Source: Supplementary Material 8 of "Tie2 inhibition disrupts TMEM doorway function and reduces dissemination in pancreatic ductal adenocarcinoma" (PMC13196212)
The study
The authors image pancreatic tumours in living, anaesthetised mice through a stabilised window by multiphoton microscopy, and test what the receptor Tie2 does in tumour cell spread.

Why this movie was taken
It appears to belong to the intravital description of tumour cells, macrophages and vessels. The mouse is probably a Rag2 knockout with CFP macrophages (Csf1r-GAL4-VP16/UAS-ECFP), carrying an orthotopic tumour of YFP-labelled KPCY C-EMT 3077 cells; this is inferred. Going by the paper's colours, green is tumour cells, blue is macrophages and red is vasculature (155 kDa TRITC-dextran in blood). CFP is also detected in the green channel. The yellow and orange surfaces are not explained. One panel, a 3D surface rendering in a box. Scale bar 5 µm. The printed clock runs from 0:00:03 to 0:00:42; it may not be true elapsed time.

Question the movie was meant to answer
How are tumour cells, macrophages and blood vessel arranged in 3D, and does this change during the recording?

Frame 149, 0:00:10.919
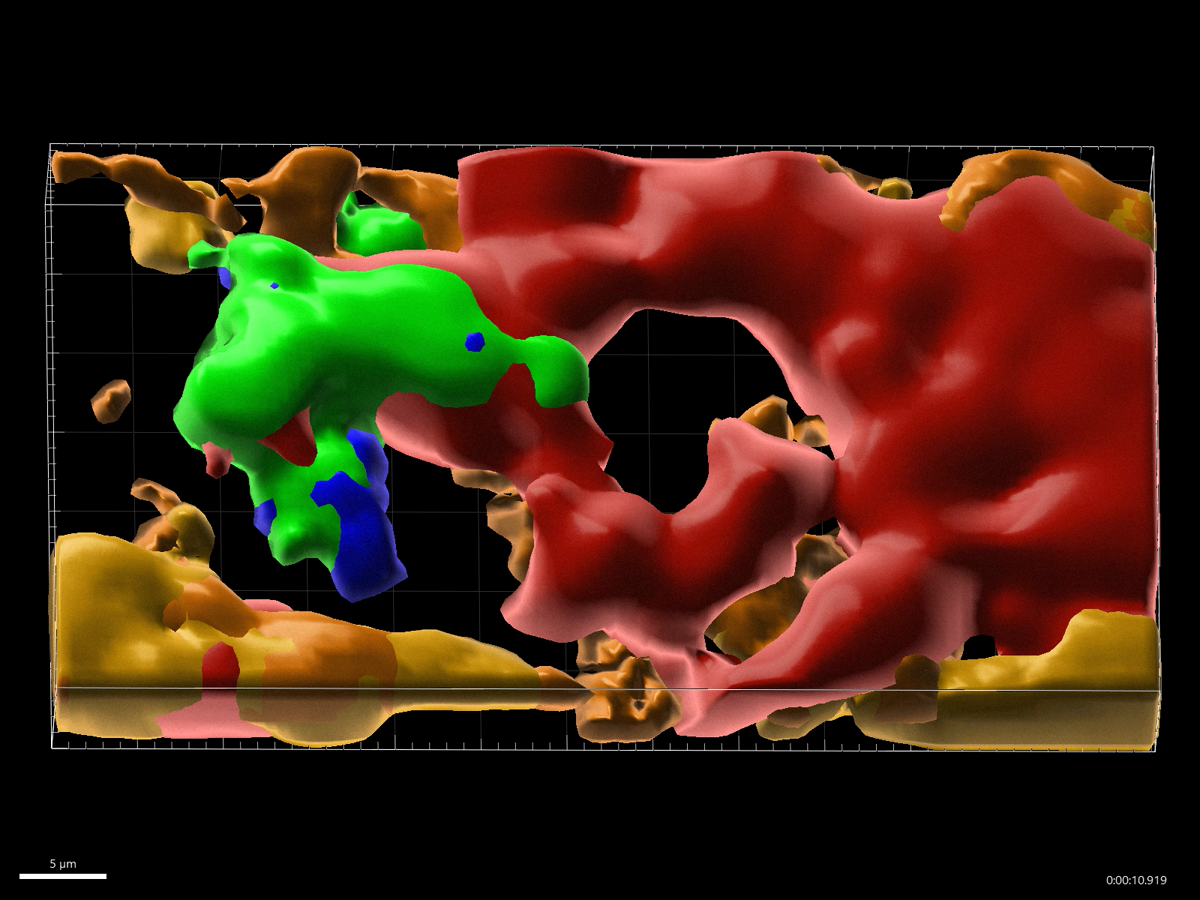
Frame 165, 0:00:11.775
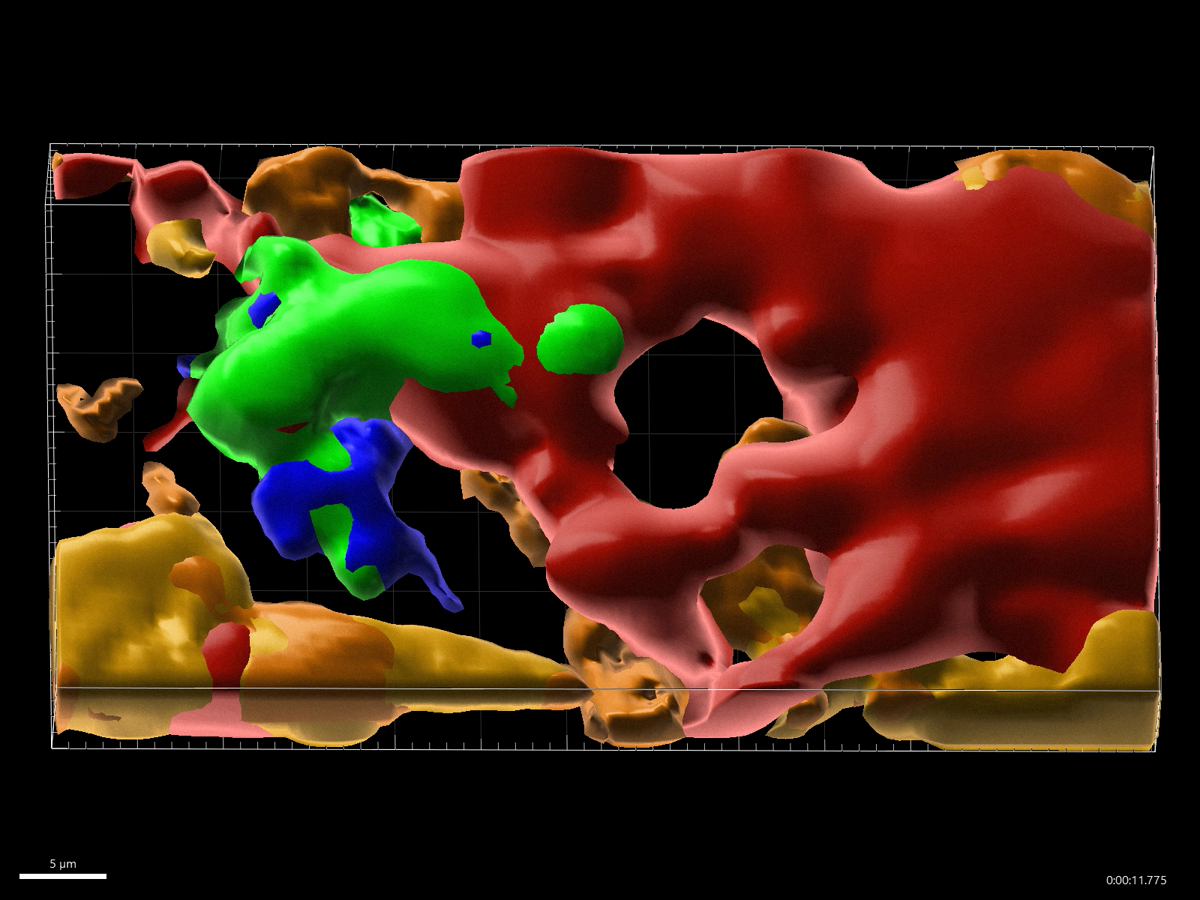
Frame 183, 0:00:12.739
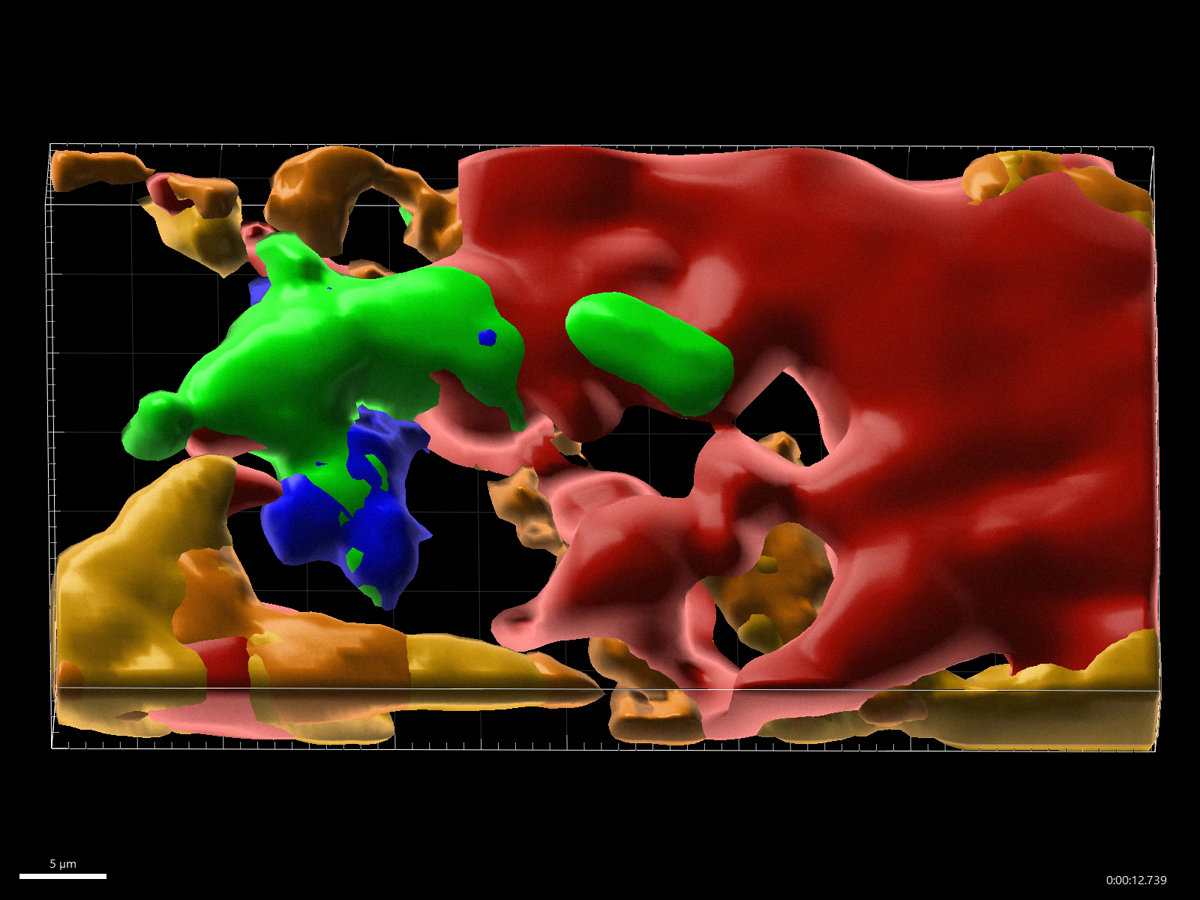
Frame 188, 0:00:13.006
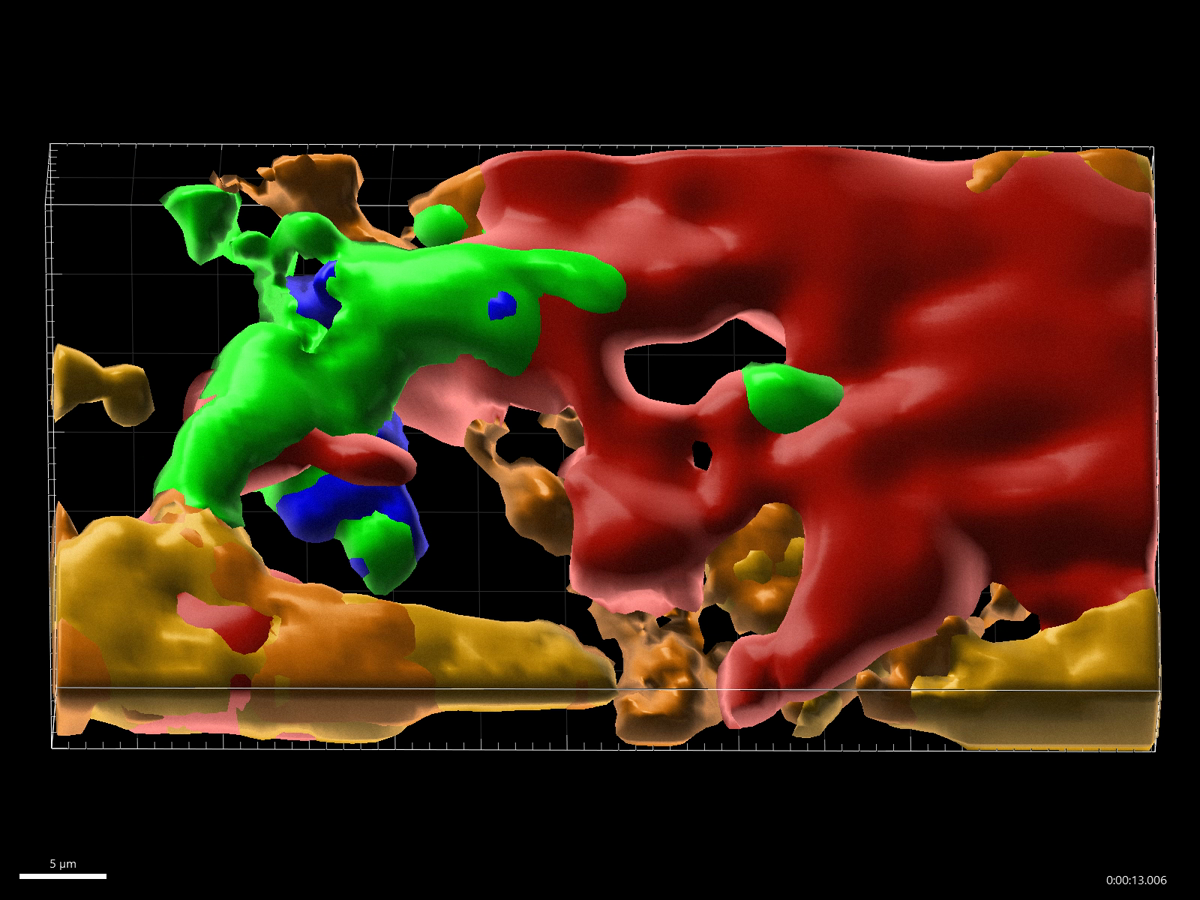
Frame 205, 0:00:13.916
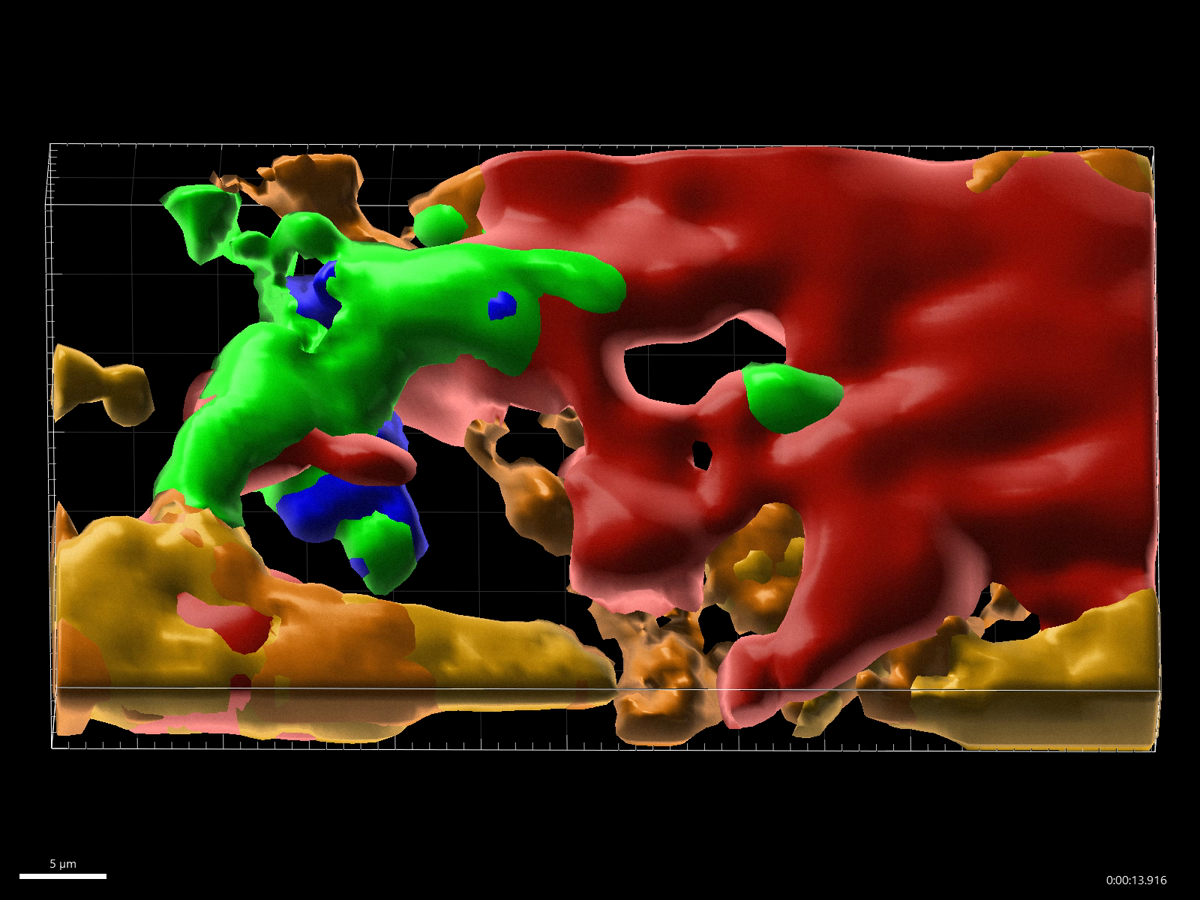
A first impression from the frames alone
Tumour-signal bodies leave the same tip twice, just past one macrophage-signal body. Frames: a bulb grows past the tip speck (frame 137), reads as separate (154) and becomes a rod about 10 µm long and 4 µm wide (171). A finger then extends where the rod began (188), and a second separate body lies at the finger's former end (214). Known: in breast cancer, TMEM doorways are proposed as fixed sites used by more than one cell. Inference: repeated release past one macrophage-signal point fits a reused exit site. It also fits one protrusive cell shedding pieces, or one tilted process dipping in and out of the rendered volume. The background does not describe serial release.

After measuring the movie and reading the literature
Tumour cells leave one macrophage spot in turn
In one recording of a living mouse pancreatic tumour, a tumour-coloured body separates twice just beyond the same small macrophage-coloured spot near a vessel, an event the paper already presents as two cancer cells entering the blood through one doorway.

Untested first: no nuclear label, no labelled endothelium and no macrophage-free comparison exist here, so whole cells, a vessel-wall doorway and macrophage action are not shown. This is one event in one recording.

The first reader saw tumour-signal bodies leave the same tip twice, just beyond a small macrophage-signal body. The separations are real, 2 of 2. The rendering holds only 17 volumes, and its clock is a volume index: each whole second matches the next-numbered frame of Supplementary Material 4, the fluorescence movie of the same tissue (r=0.986, n=8, only at the expected lag). The rendered surfaces can therefore be tested against signal.

In fluorescence, a neck joins the first body to the tip in frame 11; by frame 13 they separate at all 8 of 8 settings. A finger follows in frame 14, with a dim body still further out. The finger's end becomes separate in 6 of 8 settings at frame 15 and 8 of 8 at frame 16. The rod size is about right, 11 x 5 um. The bodies carry almost no blue. A third body appears by frame 28, but no joined stage was caught.

Several measurements speak against a reused exit. The first body vanishes after frame 14, and only one free body is visible in frames 15-23, so it may have moved back. The body of frame 23 becomes two in frame 24. The lumen body appears abruptly at frame 25. And 42% of tumour-signal edge in the field lies within 8 px of blue, so a blue neighbour is unremarkable. My automatic release count missed the visible releases and is no control.

The blue spot advances only about 6 px over frames 13-28. "Over the vessel" needs care: red within the bodies is about 68-97 in frames 12-13, and bodies in the bright pool, at about 200, appear from frame 25. Movement of about 1-2 um/min is migration speed, not fast blood flow (inference).

The best reading, about 55%, is single tumour cells passing one contact point in turn; shed fragments and return of one body remain open.

The paper already makes the main point. Fig. 1C is this event, with the rod arrowed, and states that two cancer cells intravasate at one doorway whose three cells stay together; Fig. 1D1 matches the first volume, and Fig. 7 draws the model. Breast work describes the same concept. What is left is descriptive order in one unreplicated event. Score low.

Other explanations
1) One protrusive cell shedding pieces without nuclei, about 20%. For: parent area falls from 296 px (frame 8) to 13 px (frame 28) as bodies of about 30-75 px appear; the rod is only about 145 um3 if an ellipsoid (inference); the frame-23 body splits. Against: a lumen body reaches 91 px, and new cell-like mass arrives at the spot later.
2) Only one body in the stated window: it moved back from x=136 to 122 between frames 14 and 15 while the finger retracted, about 17%. For: only one free body is visible in frames 15-23, and sampling is about 1.6 min per frame (inferred from Fig. 1C times). Against: the frame-15 body lies where the finger had ended, and several free bodies exist by frames 24-26, though splitting or another origin could supply those.
3) A process dipping in and out of the optical slice or rendered volume, about 8%. For: jitter and apparent depth changes, as in frame 27. Against: separation is seen in both the 3D surface and Supp. 4, and the body then travels about 30 px outwards.
4) Rendering artefact, under 3% for the separations, which are in the fluorescence. The surface colours do look partly hand-assigned: a gold surface turns green at clock 16, and no green remains at clock 42 although Supp. 4 frame 43 has green bodies.

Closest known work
Nearest: PMC13196212 (source, opened): the same event, two cells at one stable doorway. Left as new: only the release-by-release sequence (neck, gap, finger, gap) and its caveats.
PMC12399421 (opened at passages): breast cancer; streaming tumour cells enter through active TMEM doorways while the doorway tumour cell and macrophage stay in stable contact. Same concept; no such detachment sequence in the passages read.
PMC8674234 (opened at passages): mouse mammary intravital imaging; cells associate with and intravasate at TMEM doorways. Not pancreas; serial release not found in the passages read.
PMC9198798 (abstract only): the pancreas window.
PMC4484459 (abstract only): 1-10 um large oncosomes from tumour blebs, relevant to the fragment rival.
PMC4560669: attempt failed, not in the open collection.

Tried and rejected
Rendering-only artefact: rejected, the gaps are in Supp. 4. CFP bleed-through: rejected, blue is 0-4. Carriage by fast blood flow: not supported; a body moves 33 px over frames 16-26 and the lumen body 33 px over frames 25-42, roughly 1.4-1.7 and 0.8-1.0 um/min at an inferred 1.64 min per frame. Area conservation as a fragmentation test: inconclusive, depth unknown. Automatic release count as a control: failed its positive control; it flagged 42 new bodies in the field (11 in the exit zone, 31 elsewhere, 22 of those 31 within 8 px of blue) but missed frames 12-16, and many flags cluster in jumpy frames. My first main-movie segmentation printed incompletely and was rerun.

